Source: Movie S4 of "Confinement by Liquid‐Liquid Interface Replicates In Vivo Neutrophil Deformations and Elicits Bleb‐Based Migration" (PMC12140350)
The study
The authors build collagen-coated channels of culture media under silicone oil, less than one cell diameter high, whose deformable oil-media interface confines cells. Neutrophils are added to an inlet droplet and the chemoattractant fMLP to the outlet droplet, and the authors study how cells move through the channel.

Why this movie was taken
It is part of the work on how cells generate force at the leading edge. Primary neutrophils from human blood are filmed in brightfield, with no fluorescent marker; no drug treatment is mentioned for this movie. Left panel: "pioneer" cells, the first into the channel, which meet the interface in front of them. Right panel: "trailing" cells, which follow behind. White and black arrows, where present, mark protrusions of different types. Frames are 0.5 s apart, about 54 s in total; the clock is described as mm:ss, but 54:00 fits 54 s, not 54 min. Scale bar 10 µm. Channel width and migration direction are not stated.

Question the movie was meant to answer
What protrusions do pioneer and trailing neutrophils make, what are their shape and speed, and do the two groups differ?

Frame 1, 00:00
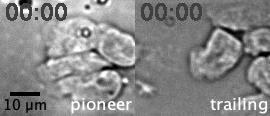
These are human blood neutrophils squeezed between a collagen-coated floor and a deformable oil-media interface, in a channel thinner than the cells. In neutrophils generally, fMLP receptors signal through Gi, PI3K and Rac to drive Arp2/3-branched actin at the front, while RhoA and myosin II contract the sides and rear. A front can advance by actin polymerisation, as a sheet-like lamellipodium or pseudopod, or by blebbing, in which cortical pressure drives membrane off its actin cortex into a rounded bulge. The movie asks which of these each group uses: pioneers must wedge the interface open, which takes force against interfacial tension, whereas trailing cells enter space that is probably already opened.

At the start both groups already look polarised. The pioneers are packed side by side; the middle one is drawn out to about 24 µm, and their outlines fade toward the side away from the crowd, consistent with thin leading edges pressed under the interface. The trailing cell has a compact, angular body and a low-contrast, apparently thin extension on its free side, with rounder neighbours behind. That suggests a lamellar protrusion, but without an actin marker or motion, a single frame cannot separate it from a settled bleb, nor prove the direction of travel.

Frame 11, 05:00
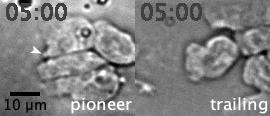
The trailing cell is pushing its front forward steadily while its cell body rounds up and pulls in behind. The front lobe advances about 1.5–2 µm in 5 s (roughly 0.3–0.4 µm/s) and broadens, with an uneven margin and no sudden rounded bulge. That favours the actin-driven, lamellar reading over a settled bleb, though brightfield cannot show the actin. Meanwhile the angular corner rounds off and retreats from the neighbouring boundary, opening a gap, and the notch between body and front becomes clearer. Release of a contact plus actomyosin contraction at the sides and rear probably drives this.

The pioneers gain less ground: the middle cell's tip holds its place. Beside it, the upper cell forms a small local bump, about 1–2 µm, over the last second or two, where the white arrow appears. Such a brief, confined bulge could be a bleb inflated by cortical pressure against the interface, but a small actin-driven pseudopod remains possible until its growth and retraction are seen.

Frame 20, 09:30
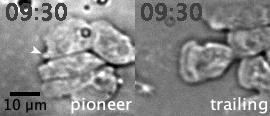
The trailing cell is now moving as a unit, its front, body and rear all advancing together. Its leading margin gains about another 1.5–2 µm in 4.5 s, close to the earlier pace, and the lobes merge into a broad, smooth crescent. The rear advances by a similar amount, while the rounded body flattens and the notch becomes shallower. This gradual, cell-wide advance still favours an actin-driven lamellar front, probably coupled to myosin II contraction that squeezes the body forward. The line inside the front's rim may mark where thin lamella meets thicker cytoplasm; a cortex left behind by a broad bleb would look similar, but no sudden expansion is seen.

The cells behind follow: the upper neighbour's front moves up roughly 2 µm, staying against the leader's rear.

The pioneers' margins around the notch are nearly stalled, and the small bump at the white arrow persists without clear growth or retraction. The study uses white arrows for rapid, bleb-like protrusions, which fits its quick onset. Behind these margins the cells are not idle: the middle pioneer's rear draws in by about 1 µm while its tip holds, so it shortens, and the upper pioneer's granular cytoplasm slides forward by roughly 0.5 µm. Rear contraction against a resisting interface could produce both, and would raise the pressure available for blebs.

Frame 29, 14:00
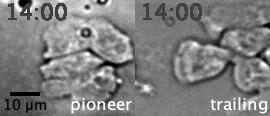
The trailing cell is still driving its front forward, but its rear now lags and is drawn into a tail. The leading margin gains about 2 µm in 4.5 s (roughly 0.4 µm/s), while the rear tip stays where the neighbours meet, so the body becomes a wedge. Residual adhesion there, with myosin II narrowing the rear into a uropod, probably explains this. The line inside the rim advances with the margin, which favours a lamella-body boundary; a cortex abandoned by a bleb would be expected to stay put and dissolve.

Both followers close in with broad, smooth fronts advancing about 2 µm, similar to the leader's pace.

The pioneers gain much less. The middle cell's tip slips back by perhaps 0.5–1 µm. The upper cell's bump is neither withdrawn nor enlarged: it persists as a blunt corner beside the middle cell, while the margin above it straightens around a notch that stays open. The upper cell's faint outer edge, farther from the middle cell, creeps forward by about 0.5–1 µm and its cytoplasm by about half a micrometre, so protrusion has slowed rather than stopped.

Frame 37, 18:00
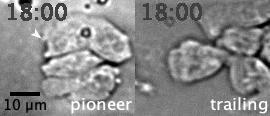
The trailing cell keeps its front protruding continuously, and its rear now catches up. The leading margin gains about 2 µm in 4 s (roughly 0.5 µm/s) without a sudden jump, while the tapered tail draws forward, consistent with gradual adhesion release and myosin II contraction. The line inside the rim moves forward with the margin, then fades until granular cytoplasm appears to reach nearly to the edge. The body probably flowed into the lamella, though a dissolving cortex could also fade, so that line is weaker evidence against blebbing than I suggested. The steady advance is stronger evidence.

The upper follower pushes a small blunt tip into the cleft behind the leader, and a gap opens at its own rear. The lower follower keeps a broad front and advances about 1 µm.

The lower pioneer makes an abrupt bulge at its rear. The margin there is rounded at 17:00; by 17:30–18:00 a pale lobe of nearly 2 µm stands out while the original rim stays inside. Onset within about 0.5–1 s fits a pressure-driven bleb, although membrane released from a rear attachment could also spring out. At the pioneers' fronts the middle tip slips back by about 0.5 µm, and the upper cell's faint outer edge gains about 1–1.5 µm. The white arrow returns at the upper cell's margin, where a new knob is only starting.

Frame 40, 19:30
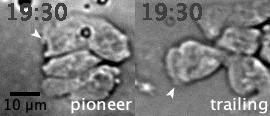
The trailing cell reorganises its front: a pale, smooth-rimmed crescent about 2–3 µm deep again stands apart from the granular body, and a notch sharpens where they meet. The leading margin gains nearly 1 µm in 1.5 s (about 0.6 µm/s), slightly faster than before. The organelle-poor crescent could be a fresh lamella or a broad bleb. The inner line lies behind the margin's position at 18:00, so it is not simply cortex left at the old edge, which favours a lamella. A second, fainter extension about 1 µm deep emerges at the crescent's lower flank: it is barely present at 18:30 and clear at 19:00, where a white arrow marks it as bleb-like. That onset within about half a second suits a small bleb better than steady polymerisation, so one cell may be using both kinds of protrusion.

The lower follower advances a little under 1 µm.

Among the pioneers, the upper cell sharpens a knob of about 1 µm over the notch, again under a white arrow. The middle tip slips back by no more than about 0.3 µm, and the lobe at the lower pioneer's rear holds its size.

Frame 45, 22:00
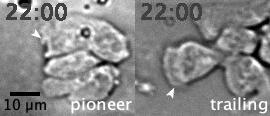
The trailing cell is widening its front, carrying the faint extension at its lower flank into one continuous, pale leading sheet. The flank fills out by about 1 µm over 2.5 s and joins the crescent, while the leading margin gains just under 1 µm (0.3–0.4 µm/s, back to the earlier pace). The flank began abruptly and is still marked as bleb-like, yet its later spread is gradual and it does not round up or retract. A small bleb being stabilised and filled would fit, and so would branched-actin growth taking over at the same site; brightfield cannot separate them. The body tapers into a sharper wedge behind the front, probably through myosin II contraction, with its tail still held at the neighbours.

The lower follower advances about 1 µm behind it. The upper follower's rear draws in by a similar amount, but its front gains less, so it shortens.

The middle pioneer shortens from both ends: its tip slips back about 1 µm and blunts, while its rear draws in by about 1 µm. Strong cortical contraction without enough protrusion to balance it would do this, and would raise internal pressure against the interface. The upper pioneer's small bump persists without clear growth.

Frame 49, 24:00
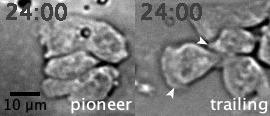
The upper follower has begun a new protrusion, a pale, pointed wedge that it pushes into the cleft beside the leader's tail. The wedge first appears as a faint film around 23:00, where a second white arrow marks it as bleb-like, and fills out by 24:00. It reaches about 2–2.5 µm within 1–1.5 s, several times faster than the leader's front, while the granular body behind barely moves. Speed, and pale cytoplasm running ahead of the granules, fit pressure-driven blebbing; the pointed form is probably imposed by the cleft. A fast actin sheet is not excluded, since brightfield does not show actin. Trailing cells can evidently make rapid protrusions too.

The leader keeps its steadier pace, about 0.7 µm in 2 s, with the sheet along its lower flank still continuous and the tail still tapered. The lower follower advances similarly.

The upper pioneer also protrudes. A faint, thin-walled rounded lobe about 2 µm across swells from its front between 23:00 and 23:30 and then holds, above the older bump, which fits a flattened bleb although its edge is faint. The middle pioneer keeps shortening slightly.

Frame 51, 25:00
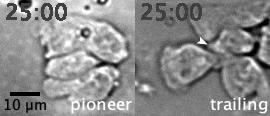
The upper follower's new wedge has stopped lengthening. After reaching about 2–2.5 µm in 1–1.5 s, its tip holds in the cleft beside the leader's tail for the next second, neither rounding up nor retracting, while the granular body stays put. A fast burst followed by a pause is what a bleb does once pressure equalises, and the white arrow still marks it as bleb-like; an actin sheet that has run into the leader and its neighbours would also stop. The pointed form is weak evidence either way, because the cleft can mould a bleb as well as a sheet.

The leader's broad front keeps its shape and gains at most 0.3 µm, and the flank sheet persists without retracting, as expected of a stable lamella. The lower follower edges forward by perhaps 0.5 µm.

The pioneers show no resolvable movement and no new bulge; their brightening is shared by the background, so it does not report a change in the cells.

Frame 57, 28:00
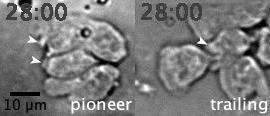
The middle pioneer now makes the clearest bleb-like protrusion so far. Its front was bare at 25:30, a pale swelling appears by 26:00, and by about 27:00 it reaches roughly 2 µm deep and 3-4 µm wide, then holds. The original bright rim persists behind it, slipping back slightly rather than advancing. This fits membrane detaching from its cortex and cytosol filling the space under myosin-generated pressure, with expansion stopping as pressure balances membrane and interfacial tension. In confined Dictyostelium, blebs likewise appear within about a second and leave the old cortex behind as a scar (PMC5051935). A thin actin sheet remains possible without an actin marker. The upper pioneer sharpens a smaller knob from 27:00, also marked as bleb-like. The middle cell had already shortened from about 22 to 16 µm before this bulge; the rounded body at the rear of the upper pioneer, which is either its own rear or a cell pressed against it, draws in by a further half micrometre or so.

The leading trailing cell contrasts with this: its broad front gains about 1 µm in 3 s, and granular cytoplasm refills the pale zone as the tail narrows. The upper follower's wedge stays extended while its body spreads into it and its rear thins to a strand, supporting a protrusion that the cell body then follows.

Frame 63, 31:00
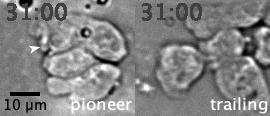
The pioneers are forming small, local protrusions while their bodies creep forward far more slowly than the trailing cells'. The middle pioneer's bulge persists over these 3 s at roughly its earlier depth and spreads sideways along the front, while the original rim stays behind it and loses some sharpness. This fits a bleb held by pressure against the interface, with the old cortex beginning to disassemble and a new one probably assembling under the membrane; brightfield cannot show either. Just above it, the upper pioneer pushes a rounded knob about 1 µm across into the notch between the two cells. It builds from about 28:30 to 30:00, then holds, which suggests a second small bleb, though a pseudopod is not excluded. The upper cell's granular cytoplasm moves up by roughly half a micrometre behind these bulges.

The trailing cells keep translocating. The leader's front gains just under 1 µm while its rear pulls in by 1.5–2 µm, so the body rounds up and leaves a thin strand, probably residual adhesion resisting myosin II contraction. The upper follower's wedge and rear both advance about 2 µm, so that protrusion now leads whole-cell movement.

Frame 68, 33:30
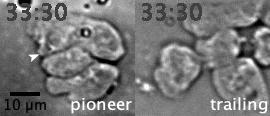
The upper pioneer makes a fresh, abrupt protrusion while its front and contents gain a little ground. Its margin beside the notch with the middle cell holds still until about 32:00; by 32:30 a pale, blunt bulge reaches 1.5-2 µm along the notch, where the white arrow has moved, and then it holds. A jump within about 0.5 s followed by arrest fits a pressure-driven bleb better than the trailing lamella's steady growth, though a rapid pseudopod remains possible. The cell's faint outer front gains about 1 µm and its cytoplasm slides forward by roughly half a micrometre. The rounded body at its rear draws in by another half micrometre, bringing its shift since the start to nearly 5 µm.

The middle pioneer's bulge does not retract; its tip advances just under 1 µm while the rim behind it fades. Cytoplasm probably flows in as the old cortex disassembles. Sustained rear contraction feeding cytoplasm and pressure to bulges at the front would explain this combination.

The leading trailing cell gains about 0.7 µm, and a notch deepens between its body and broad front lobe, probably through myosin II contraction. Both followers advance their fronts just over 1 µm, the upper one broadening its former wedge into a blunt front.

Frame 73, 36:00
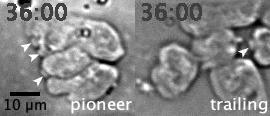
The pioneers keep adding small, local protrusions at separate sites while their bodies move less than half a micrometre. The upper cell puts out a faint bulge, roughly 1-1.5 µm, above its earlier one by 34:30, where a second white arrow appears. The middle cell then forms a pale bump of about 1.5 µm at its notch with the lower cell: absent at 35:00, it is there at 35:30. Both appear within about 0.5-1 s and then hold, which fits blebs starting at weak points in a pressurised cortex; pseudopods this small and quick are not excluded.

The leading trailing cell instead advances its front and rear together by about 1 µm (0.4-0.5 µm/s), deepening the waist between body and front lobe. The upper follower's front gains about 1.5 µm while its rear barely moves, so it elongates, probably held by residual adhesion. Behind it, another cell extends a pale protrusion of 1-1.5 µm into the open gap, starting at about 34:00 and marked as bleb-like from 35:00. It grows over about 2 s, slower than the pioneers' bumps but quicker to appear than the leader's steady front, so speed alone does not separate the two groups.

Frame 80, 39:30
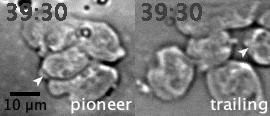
The pioneers' upper cell is turning its scattered small protrusions into one broader front. The ragged margin where the earlier bumps sat becomes a smooth, rounded lobe by about 38:00-38:30, gaining perhaps 1 µm, although its earlier edge was faint. Cytoplasm probably fills behind the bulges while a new cortex assembles, but brightfield cannot show it. The rounded body at its rear sharpens to a pointed tip, consistent with myosin II contraction around a remaining attachment. The middle cell's bump beside the lower cell holds at about 1.5 µm, neither retracting nor leading its body forward.

Among the trailing cells, the leader moves front and rear about 1.2 µm (0.3-0.4 µm/s). The upper follower's held rear now releases: it draws in 1.5-2 µm and rounds off, still trailing the small knob it has carried on a short strand since about 28:30, while its front gains similarly. The cell behind it keeps widening and lengthening its protrusion, by about 1.5 µm over 3.5 s. It is still marked as bleb-like, so a quick bulge here passes into sustained growth, either through actin assembly or through further blebbing: confined neutrophil-like cells without WAVE-driven actin advance by processive blebs (PMC6805013).

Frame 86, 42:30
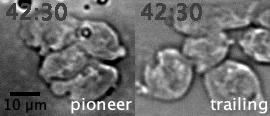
The middle pioneer is widening its small bump, beside the lower cell, into part of its front. The bump keeps an outward reach of about 1.5 µm while spreading into the cleft between the two cells from about 40:30 to 42:00. The old rim behind it fades and granular contrast becomes continuous with the bump. This fits a bleb being filled with cytoplasm as its old cortex disassembles, although the gradual second phase could involve actin polymerisation, and brightfield cannot separate the two. The cell body does not follow. The upper pioneer's front gains at most 1 µm, turning scalloped again, so my smooth, unified lobe was short-lived.

Among the trailing cells, the leader's front gains about 1 µm (0.3 µm/s) and its lobe extends a pale horn along the deepening notch, while the body's upper corner stays put. Its rim also reaches the bright particle ahead by about 41:30 and begins to push it, so the front now works against an obstacle as well as the interface. The upper follower advances about 1.3 µm. The cell behind it narrows its protrusion into a point and advances about 2 µm toward the follower's rear knob, with granular cytoplasm following: sustained, translocating protrusion rather than a bulge that stops.

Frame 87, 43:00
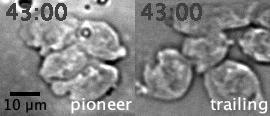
Neither group changes its protrusive behaviour in this half-second, so the interval mainly tests which structures are stable. The middle pioneer's widened bump beside the lower cell neither inflates further nor retracts, and the upper pioneer's scalloped front and the cell bodies hold their positions. The pioneers' brightening is shared by the background, so it does not report cytoplasm filling the bump or a loss of cortex. A hold is what a bleb would do once pressure and tension balance, but a stalled actin-driven pseudopod would look the same over so short a time.

In the leading trailing cell, the pale horn beside the notch persists and its front edges out by perhaps 0.3 µm, close to the limit of what can be resolved but compatible with its earlier slow, continuous advance. The upper follower keeps its blunt front and rear knob, with no new protrusion or detachment visible.

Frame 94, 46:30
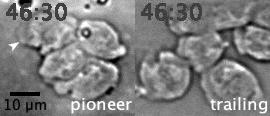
The cell behind the upper follower is reshaping its leading edge from a narrow point into a broad front. A thin, pale film fills in along its upper flank from about 43:30, and by 45:00-45:30 it joins the old point in one smooth crescent ahead of the granular cytoplasm, gaining almost 2 µm overall. Gradual lateral spreading of this kind favours branched-actin growth over a single bleb burst, though brightfield cannot show actin.

The other trailing cells keep translocating. The leader's front gains about 1.3 µm (nearly 0.4 µm/s), its horn thickens and the notch opens wider, while its rear lags. The upper follower moves front and rear together by about 1.5 µm.

The pioneers' bodies stay in place. The upper cell's lower front corner extends a faint protrusion of perhaps 2 µm, clearest by 46:30, where a white arrow appears; its late, local onset would fit a bleb, but it is too faint to classify. The lower cell's pale front lobe draws back slightly, so these small protrusions do not reliably lead to advance.

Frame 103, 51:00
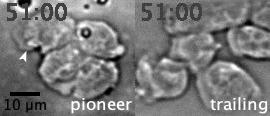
The upper pioneer makes another abrupt, local protrusion while its body moves less than half a micrometre. The faint corner extension barely changes until 48:30. Over the next 0.5-1 s a pale, rounded bulge 1.5-2 µm deep swells around it, where the second arrow appears at 49:00. The bright original margin stays inside, and the bulge changes little in the last second or so. This fits a bleb lifting off its cortex better than an advancing lamella, though a rapid pseudopod remains possible.

The lower pioneer's pale front lobe, joined to its body by a neck, keeps drawing back by about 1 µm. The middle cell's margin spreads over the space it leaves, so by 51:00 the two outlines run together.

The trailing cells keep translocating. The upper follower and the cell behind it move just over 2 µm in 4.5 s (about 0.5 µm/s), the follower bringing its knob along while a second, inner contact stretches into a strand, probably by residual adhesion. Its front renews a pale, squared rim by 51:00. The leader advances 1-1.5 µm as its notch deepens, nearly separating front lobe from body. It pushes the bright particle ahead by about half a micrometre, and a small pale lobe swells below the particle from about 48:00, so the obstacle is probably helping to divide the front.

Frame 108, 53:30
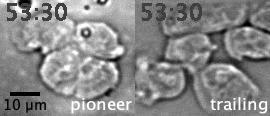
The upper pioneer now seems to be consolidating its last bulge. The outer margin holds its reach without retracting, while the bright original margin inside loses definition late on and mottled cytoplasm reaches the rim. This fits cortex breakdown and cytoplasmic filling after a bleb, although the final frame's brightening, shared by the background, exaggerates the fading. Pioneer bodies move by no more than about 0.3 µm, and the middle and lower cells' joined margin merely fills in.

The trailing cells keep translocating. The upper follower moves front and knobbed rear about 1.5 µm in 2.5 s (0.6 µm/s), while its inner contact stays tethered. The cell behind it and the lower follower gain 1-1.5 µm. The leader's rear draws in similarly, but its horn shortens by over 1 µm, so not every trailing protrusion persists.

Overall, pioneers advance slowly and unevenly through abrupt, local, bleb-like bulges: since the start the upper cell's front has gained some 8 µm and its contents about 5-6 µm, while the middle cell has mainly shortened. Trailing cells mostly sustain broad, probably actin-driven fronts that their bodies follow faster.

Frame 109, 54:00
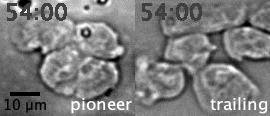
Neither group changes how it protrudes in this last half-second, so the frames mainly test whether the latest structures are stable. The upper pioneer's bulge keeps its reach. Although the shared brightening has now subsided, no continuous bright margin returns inside it and the cytoplasm stays mottled. This modestly supports cortex breakdown and filling after a bleb, but a maturing pseudopod could look similar. The middle and lower pioneers keep their outlines; the contrast shifts inside them are too brief to read as cytoplasmic flow.

Among the trailing cells, the upper follower and the cell behind it edge forward by perhaps 0.3-0.5 µm, near the resolution limit but in line with their earlier pace. The follower's rear knob lags and looks more pointed, as if residual adhesion were stretching it while the body pulls away. The leader and lower follower barely move.

The contrast is therefore one of pace and form, not of moving against standing still: pioneer bulges persist and the upper cell's body creeps after them, whereas trailing bodies follow broad fronts more quickly. Actin and cortex remain inferred.

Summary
Neutrophils advance by coupling protrusion at the front to contraction and adhesion release at the rear, here beneath a deformable oil-media interface. The leading trailing cell's front and rear each moved about 18-19 µm in 54 s (0.3-0.4 µm/s), its front staying mostly broad while its tail narrowed and was drawn in (14:00-31:00). Its followers moved similarly; one made a fast wedge at 23:00-24:00 that its body then followed.

The pioneers stayed packed together and moved more slowly and unevenly. The upper one's faint front gained about 8-10 µm (roughly 0.2 µm/s), its granular contents about 5-6 µm, and the rounded body at its rear, possibly a separate cell, nearly 5 µm, mostly before 33:30. The middle one made no net gain at its tip: it shortened from about 22 to 16 µm by 25:00, then bulged. Small bulges arose abruptly at 26:00-27:00, 32:30, 35:30 and 48:30-49:30, stopped, persisted and seemed to fill with cytoplasm; one formed at the lower cell's rear at 17:30. Actin polymerisation, cortical detachment and myosin contraction are inferred.

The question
Partly answered. Pioneers mainly made local, blunt or rounded bulges, 1-2 µm deep, appearing within 0.5-1.5 s and then holding; 26:00-27:00, 32:30, 35:30 and 48:30-49:30 show this best and suggest blebs. Trailing cells mainly sustained broad, thin fronts at 0.3-0.6 µm/s that bodies followed (19:30-22:00, 39:30-46:30), suggesting actin-driven lamellae. The groups differ in tendency, not absolutely: white arrows, which the study uses for rapid bleb-like protrusions, also mark trailing cells at 19:00, 23:00 and 35:00, and no black arrow (sheet-like) was found. The study's companion LifeAct movies of neutrophil-like PLB-985 cells agree with the tendency: a pioneer pushes out actin-poor bulges ahead of an old actin line, with actin concentrated at its rear, and a trailing cell changes from sheets to blebs on reaching the interface. Few cells, faint edges and no actin or membrane marker here prevent firm classification of each protrusion.

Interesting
1. Pioneer bulges were kept rather than retracted (28:00-33:30, 49:30-54:00), while the middle cell shortened beforehand and the upper front crept forward. Rear contraction could pressurise blebs that ratchet the interface open. Moderate confidence in shortening and persistence, low in mechanism. Test with membrane and F-actin markers, blebbistatin, CK-666 and altered interfacial tension.

2. The upper follower's rear was held, released, then kept a knob and an inner strand (36:00-39:30, 51:00-54:00). Residual adhesion to collagen or neighbours could limit speed, or the strands could be retraction fibres. High confidence in the tethering, low in its cause. Test with integrin blockade, non-adhesive coating and adhesion imaging.

3. The leader's front became divided by a deepening notch (33:30-54:00), and from about 40:00-41:30 its edge met a bright particle and pushed it about 2 µm. The notch began before contact, so two fronts may compete, with the particle then dividing the rim further. Moderate confidence in the division and pushing, low in the cause, because the panel edge cuts the view. Test with a wider field, Rac/PI3K reporters and defined beads.

